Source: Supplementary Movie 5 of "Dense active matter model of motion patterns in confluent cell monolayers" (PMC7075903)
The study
The authors develop a physical theory and computer simulations of how cells move within a crowded epithelial sheet, and compare them with time-lapse recordings of human corneal epithelial cells grown in culture.

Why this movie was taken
It is raw experimental footage (experiment 7) of the kind from which cell velocities were measured by particle image velocimetry. Spontaneously immortalised human corneal epithelial cells (HCE-S) were plated in a 12-well tissue culture plastic plate, grown overnight to confluence, washed, and given fresh HEPES-buffered medium. No drug or wound is described. Imaging is phase contrast with a ×10 magnification at 37 °C; there is no fluorescent marker. Single panel, field of view 867 × 662 µm, one image every 10 min for about 48 h. No clock or scale bar is visible in the first and last frames. According to the authors, rounded white objects are cells that have left the sheet and lie above it; the grey layer is the sheet.

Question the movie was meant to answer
How do cells in a confluent corneal epithelial sheet move and behave over two days?

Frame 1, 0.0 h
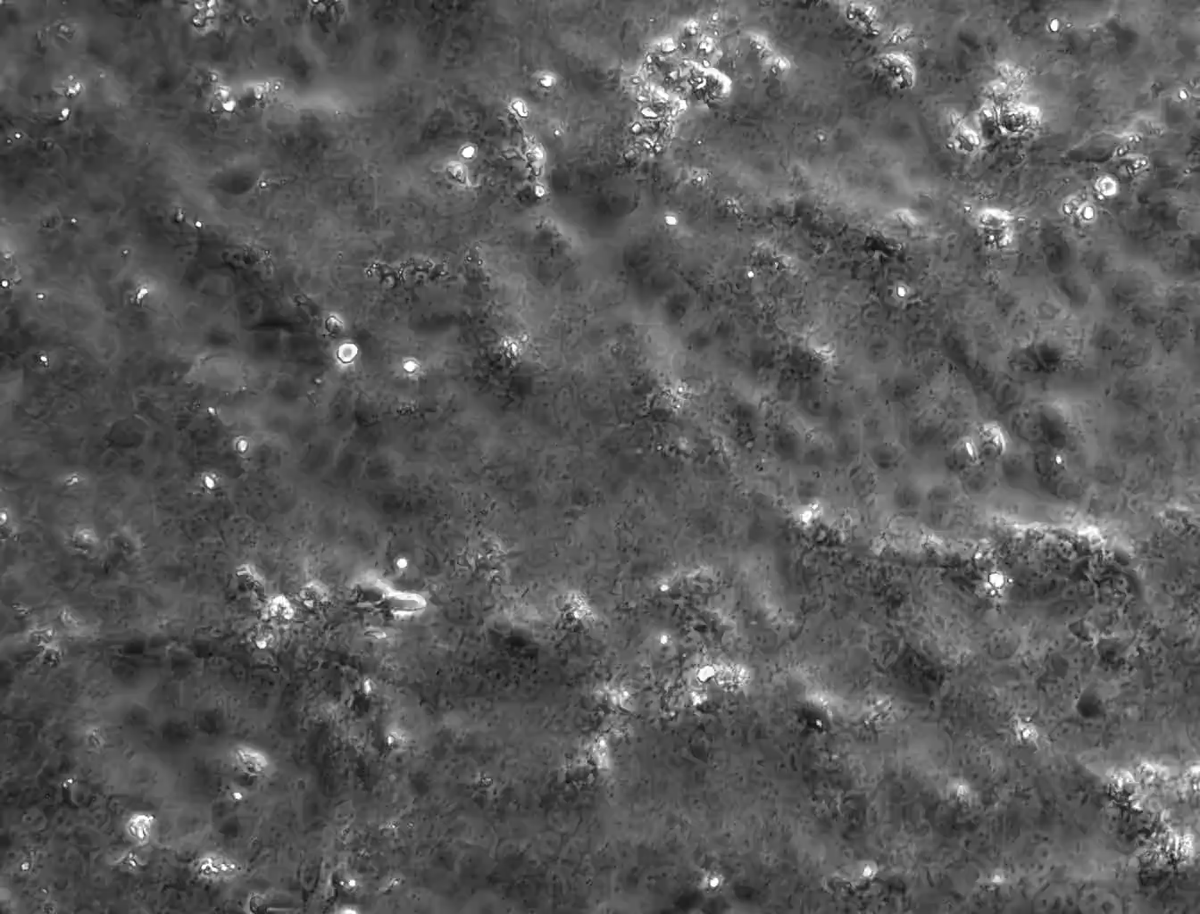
The system is a crowded epithelial sheet of human corneal epithelial cells, with no wound or free edge to move into. In epithelia generally, each cell grips its substrate through integrin adhesions, pushes out actin-driven protrusions beneath its neighbours, and is tied to those neighbours by cadherin junctions linked to contractile actomyosin. A cell can therefore travel only if its neighbours yield or move with it, so individual crawling can add up to shared flows. The cornea uses the same abilities to replace its surface, as cells divide, migrate and are shed. The recording asks how much motion such a sheet generates by itself over two days, undriven by a wound or drug.

At the start, the sheet is already closed: the grey layer runs across the whole field with no clear bare gap, and individual borders are barely resolved, as expected where tightly packed, flattened cells offer little phase contrast at their edges. Above it lie single rounded, refractile cells and granular clusters, so the culture had already lost cells from the layer before filming. Some are probably dead or were never incorporated after plating. Uneven shading may reflect local thickness or piling. One frame cannot show whether the sheet is flowing or jammed.

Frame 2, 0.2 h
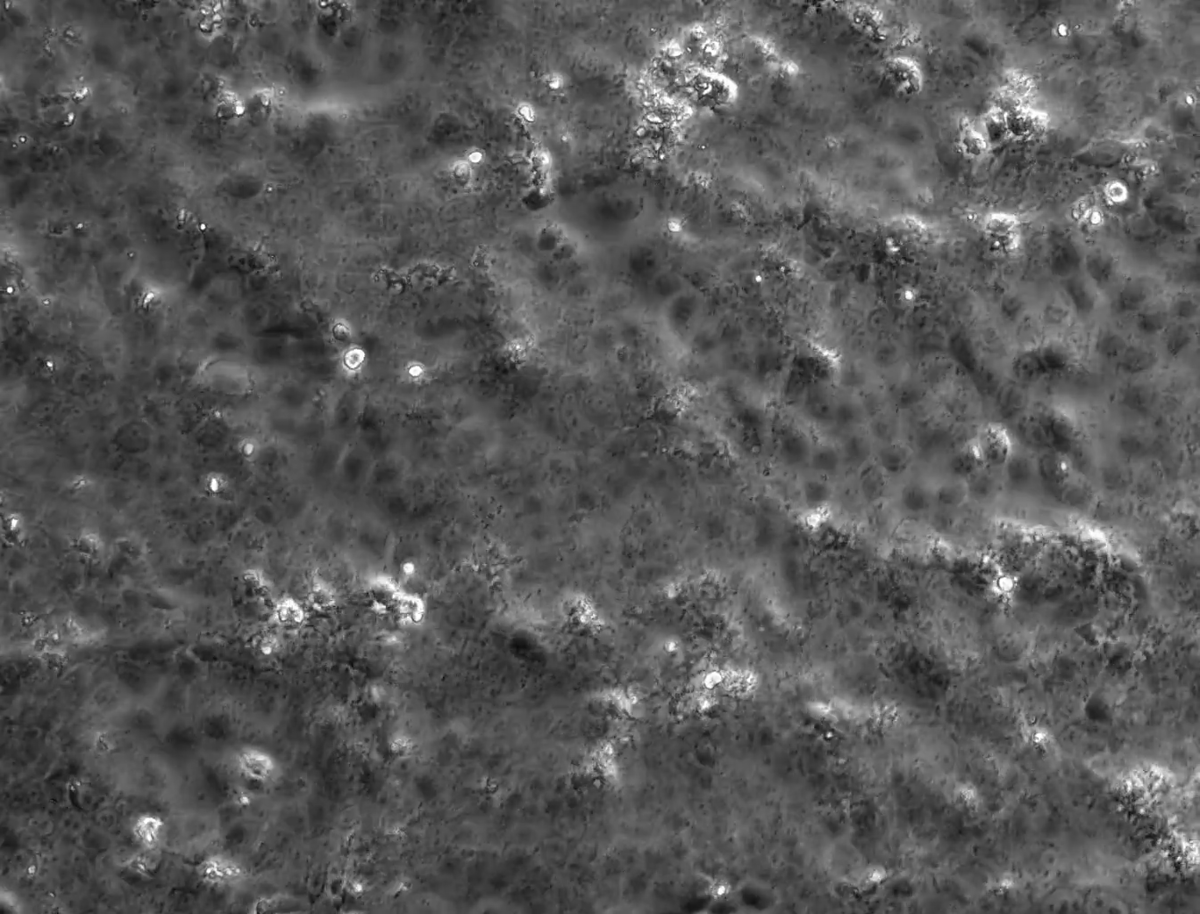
The sheet shows no clear rearrangement in these first ten minutes: cells and overlying clusters keep nearly the same spacing. Floating and attached objects alike are displaced by about 5–7 µm in one direction, which fits stage drift better than a collective flow, since an undriven sheet would be expected to move differently from place to place. Junctions and substrate adhesions have probably had too little time to remodel for neighbour exchange to show.

Above the layer, one elongated, refractile body becomes a more compact, rounded cluster. It may be a detached or weakly held cell retracting as its cortical actomyosin contracts, though a loose piece tipping over would look similar. Oval cell bodies, probably including nuclei, now stand out more clearly between the clusters; a small focus change explains this better than thickening, and it supports the earlier reading of a continuous, packed epithelium.

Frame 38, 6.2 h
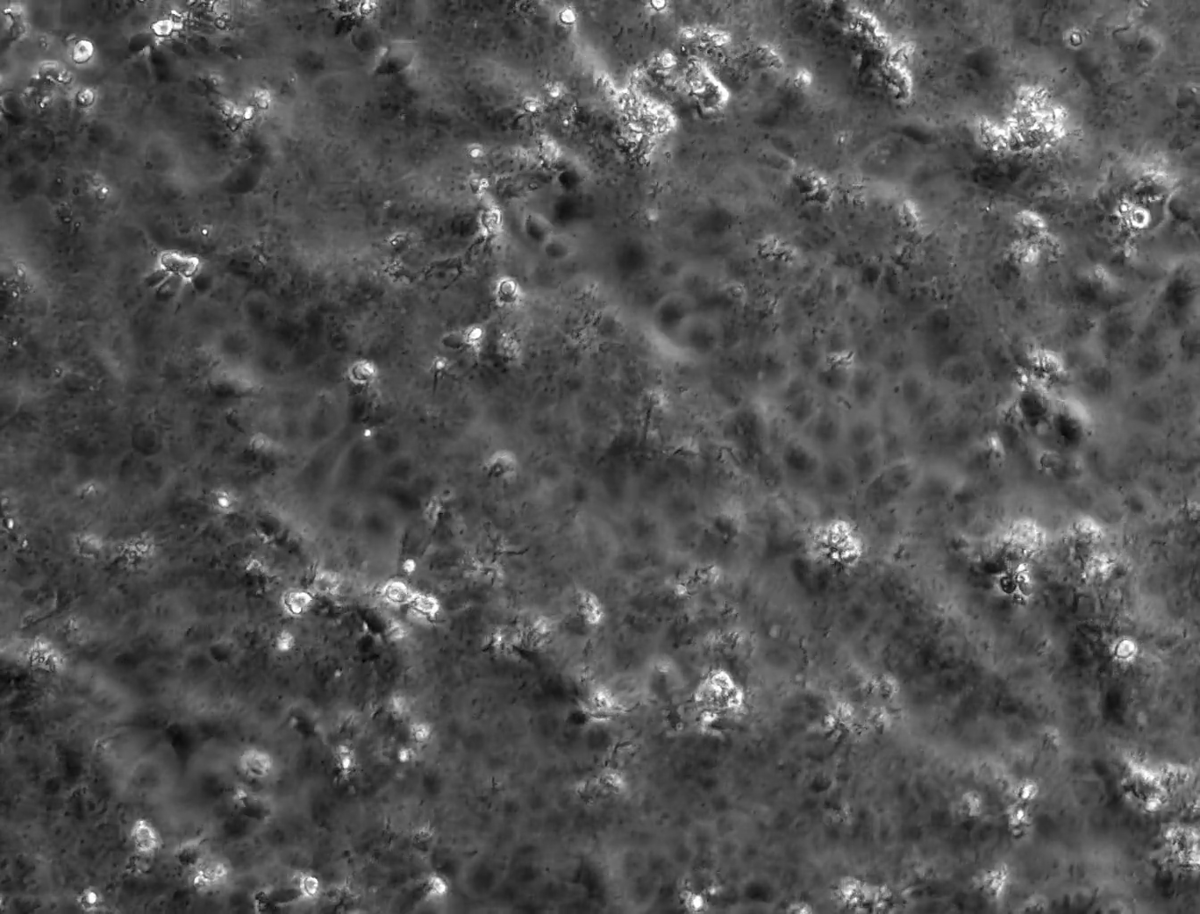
The sheet is quiet at first and remodels locally rather than streaming as one. With the early stage shift set aside, the layer creeps by only about 1 µm/h over six hours, and a typical riding cluster shifts about 8 µm; a few near the upper right reach 20–30 µm while several at left and below barely move. Such uneven motion cannot be stage drift alone. The slow start may reflect tight packing or recovery from the wash and medium change.

The clearest change is contraction. A granular ridge bordering the area of well-resolved cells, extended at the start, draws together within 2–3 h and gathers into compact rosettes. Nearby, an elongated dark fold at 4 h shortens by 5–6 h into dark bodies beside a granular tuft. Actomyosin tension in superficial or poorly attached cells probably pulls this material together, although sheet compression could buckle it similarly.

Late in the interval, two adjoining flattened bodies on the left lift within about 20 min into a refractile clump, with elongated bodies still radiating from its base. Partner cells peeling and retracting together fits this better than neighbours squeezing out a single cell, though extrusion remains possible. The layer stays closed.

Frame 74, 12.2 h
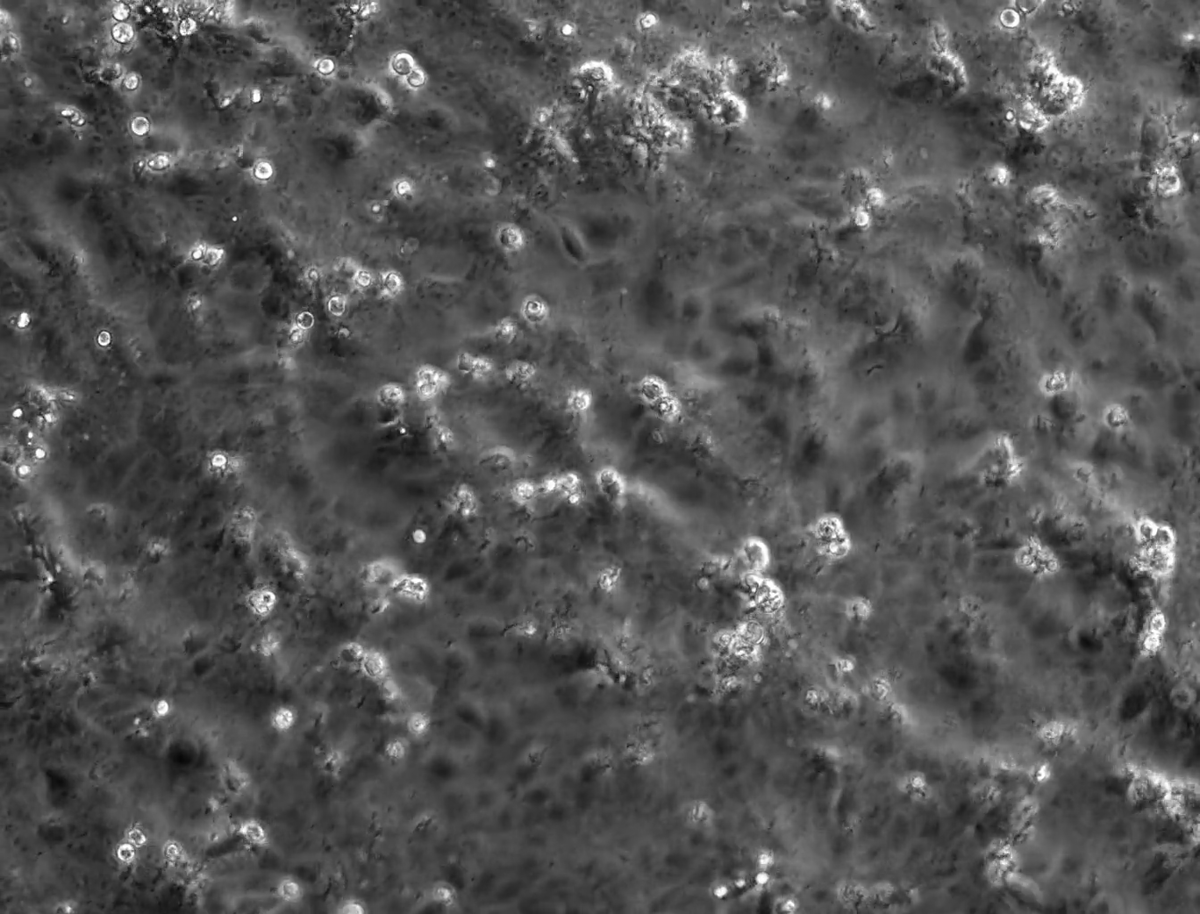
The sheet has begun to move faster while it keeps contracting locally and probably shedding. The layer now drifts by roughly 2–3 µm/h, and a typical rider travels about 18 µm in six hours, twice as far as before. Motion leans rightward overall without forming one stream: riders along the top and at upper right move 30–40 µm, several below centre rise 25–30 µm, some at lower left go the opposite way, and a rosette right of centre shifts under 10 µm.

On the right, one of two dark bodies beneath a granular tuft becomes a rounded, refractile cell by 7.2 h, then shrinks markedly by 10.2 h without visibly dividing. This looks more like a dying or detaching cell than mitosis. More rounded cells lie above the layer, especially at upper left; the sheet probably sheds many, though some could drift in through the medium.

Around a patch of well-resolved cells, a curved border sharpens at 8–9 h and fades by 11–12 h. Nearby, a diagonal ridge draws out until 10–11 h, then gives way to compact clusters. This repeats the earlier ridge-to-rosette sequence, so tension probably builds slowly and releases as superficial attachments fail; buckling remains possible. No lasting gap opens, so neighbours probably spread to fill vacated space.

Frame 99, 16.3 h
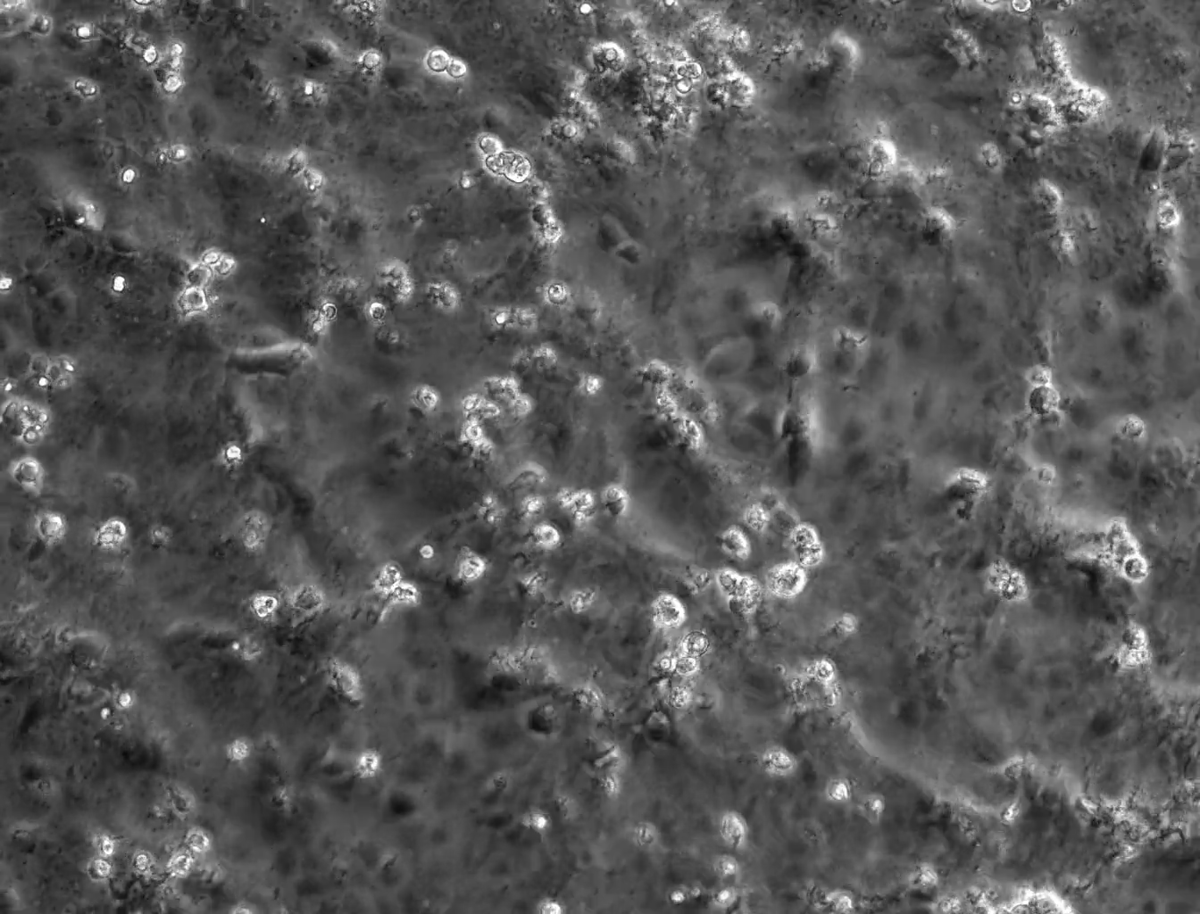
The sheet now moves at about 5 µm/h, and its regions shear past one another while converging in the middle. In four hours, bodies across the upper left and upper centre ride roughly 20–40 µm rightward, while those along the whole lower part travel 25–40 µm leftward and down. Between these streams, riders left of a new dark fold in the central-right area move up to 30 µm rightward, and those to its right move 15–30 µm leftward. The fold runs across this convergence, appearing at 13.2–14.3 h and darkening until about 15.7 h, so local compression is probably buckling the sheet. This gives buckling more weight than my earlier emphasis on tension alone, although contraction could drive the convergence.

The curved border at lower right behaves differently: it sharpens over hours and shifts with the overlying bodies, so it is probably the edge of a raised or overlapping layer.

Shedding probably continues. A dark, fold-like body at upper left of centre at 15.0 h becomes a refractile clump by 15.7 h, repeating the fold-to-cluster sequence. Beside the central-right fold, two clumps meet by 14.3 h, then loosen into distinct rounded cells, suggesting weakened contacts. The layer stays closed.

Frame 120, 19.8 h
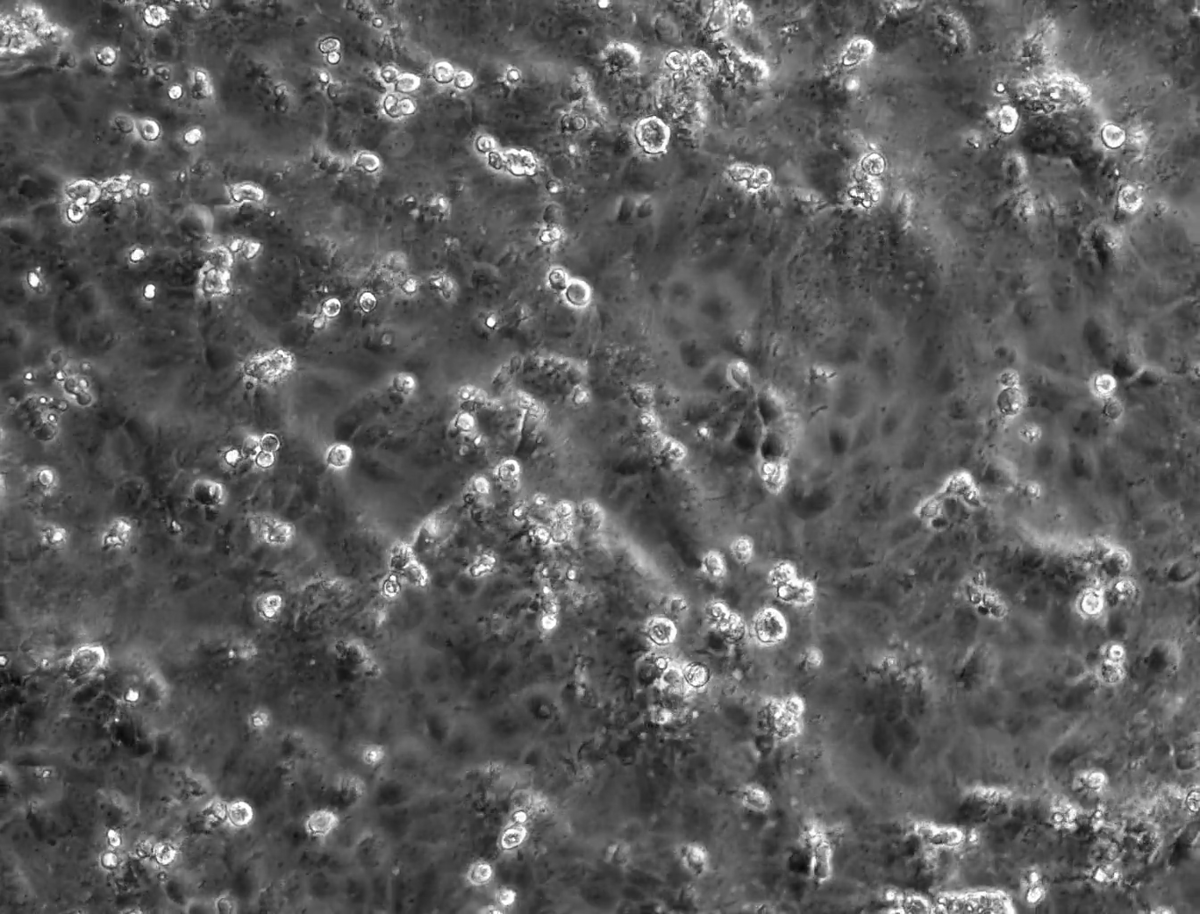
The compressed sheet is now letting its folds fail into clusters of separate cells. The central-right fold opens from about 18 h into several dark cell bodies joined by thin strands, and by 19.8 h they are gathered beneath refractile clumps. Probably some adhesions between buckled cells give way while others still hold under actomyosin tension. A dark elongated body at left becomes a refractile clump far faster, within about 40 min, as expected of a weakly attached cell rounding up.

Convergence continues. Riding bodies at left drift roughly 12–28 µm rightward, while a broad area from the central right to the lower right moves leftward and down, carrying a rounded group about 30–35 µm. Left of centre, a ridge sharpens after 18.7 h and forms an arch over granular material, probably the next compression site.

The lower-right border shifts downward with this flow, then fades by 19.8 h, leaving fragments, so the raised edge was transient. Resolved, flattened cells fill the area beside the failing fold; the layer remains closed.

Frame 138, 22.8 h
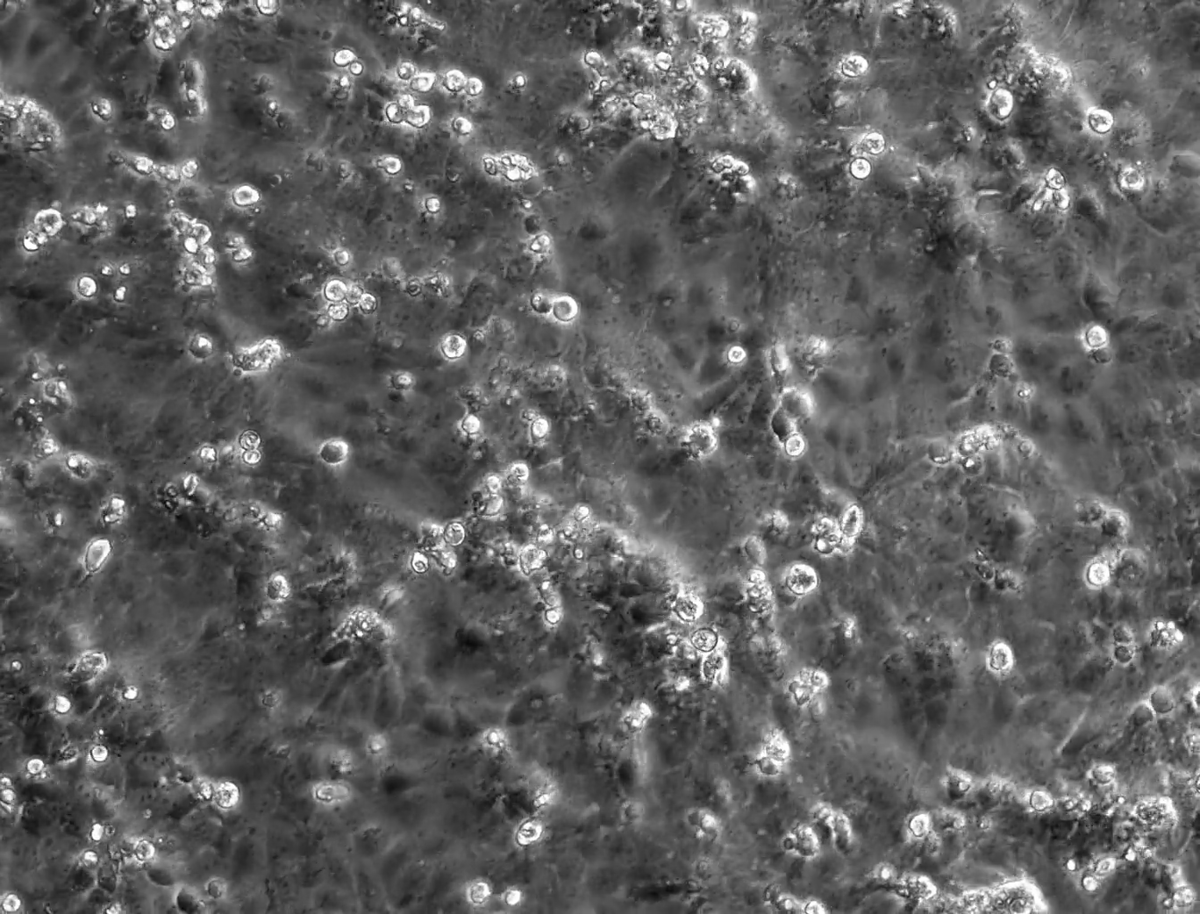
The sheet's uneven motion has changed direction on the right. Rounded cells beside the failed fold travel about 30–45 µm upward and rightward in three hours, and riders near the right edge rise about 20–35 µm. The upper-left corner moves the other way, carrying riders about 20–35 µm downward and leftward, while some bodies between these areas shift less than 5 µm. The earlier leftward convergence has therefore lapsed on the right, consistent with transient local flows whose direction depends on how neighbours pull and yield. Riders and the layer beneath them shift together, so these displacements belong to the sheet.

The ridge left of centre thickens into a dense granular mass with dark bodies below it, supporting my guess of a new compression site. At left, a narrow dark fold appears near 21.3 h and has given way to compact clumps by 22.8 h; below it, a clump forms with elongated bodies radiating from its base, probably still tethered.

At right, a dark body rounds up by 20.3 h and stays single for 2.5 h, favouring detachment over mitosis. Nearby, a long loop at 22.3 h shortens into a compact oval by 22.8 h, probably as a loosely held cell retracts. The layer stays closed.

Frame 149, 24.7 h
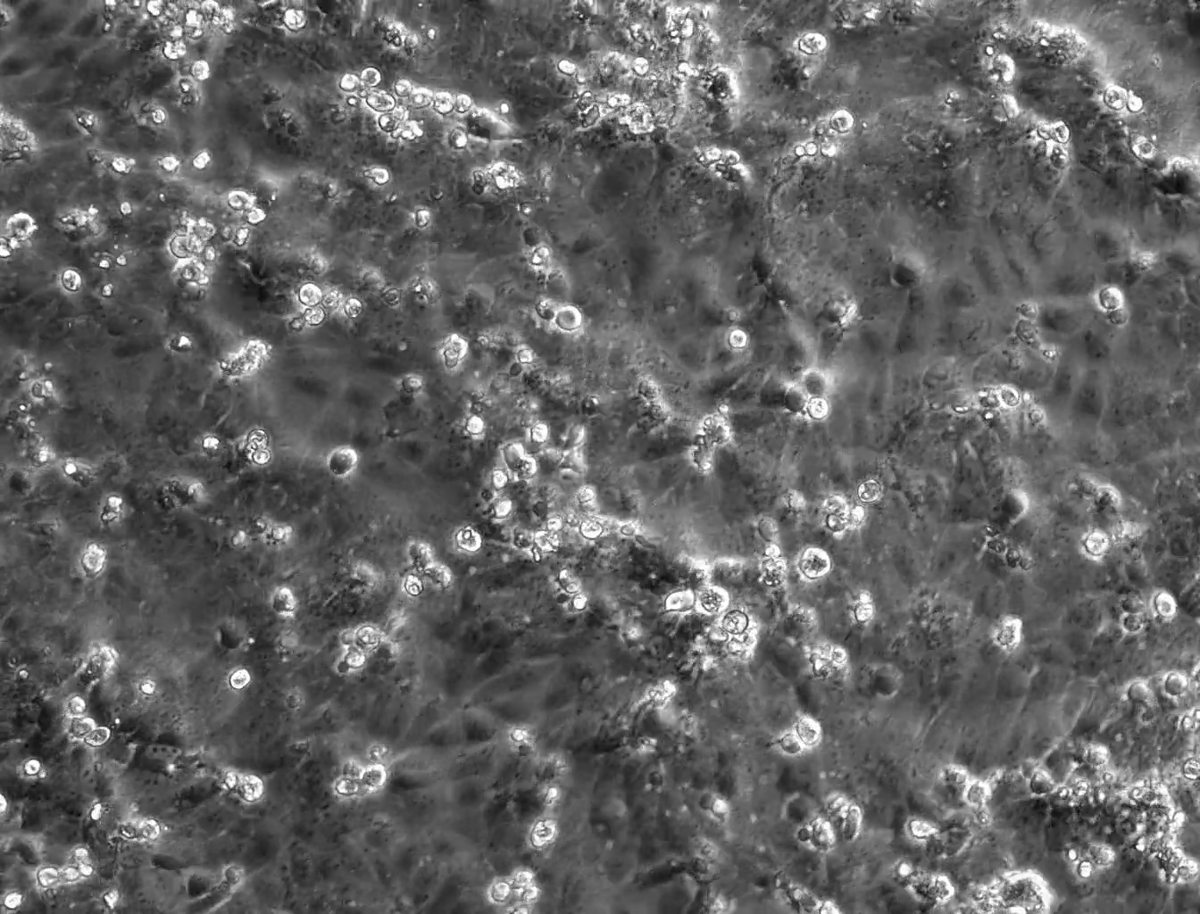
The right side of the sheet surges upward in the strongest flow so far, while bodies over the upper centre go the other way. The layer across the upper right moves at about 12–15 µm/h as one broad patch, carrying riders 20–35 µm upward in two hours; two bodies at the top move about 25–35 µm up and leftward, others at upper centre about 10 µm left and down, and bodies left of centre under 15 µm. The right-hand flow has thus strengthened since the last interval, and the sheet between these groups is probably being stretched.

The dense mass left of centre now breaks up. From about 24 h its upper border pulls into a taut edge bridging two clusters, granular material between them thins, and a refractile cell emerges beneath the edge. This repeats the earlier ridge-to-cluster failure, probably as tension parts weak adhesions. A new dark fold appears at the upper right edge by 24.0 h.

Below the right-hand clusters, a smooth, dark cell rounds up by 24.3 h; mitosis, swelling or early detachment could explain it, and it has not divided. The earlier compact oval becomes a small round cell, supporting retraction. The layer stays closed.

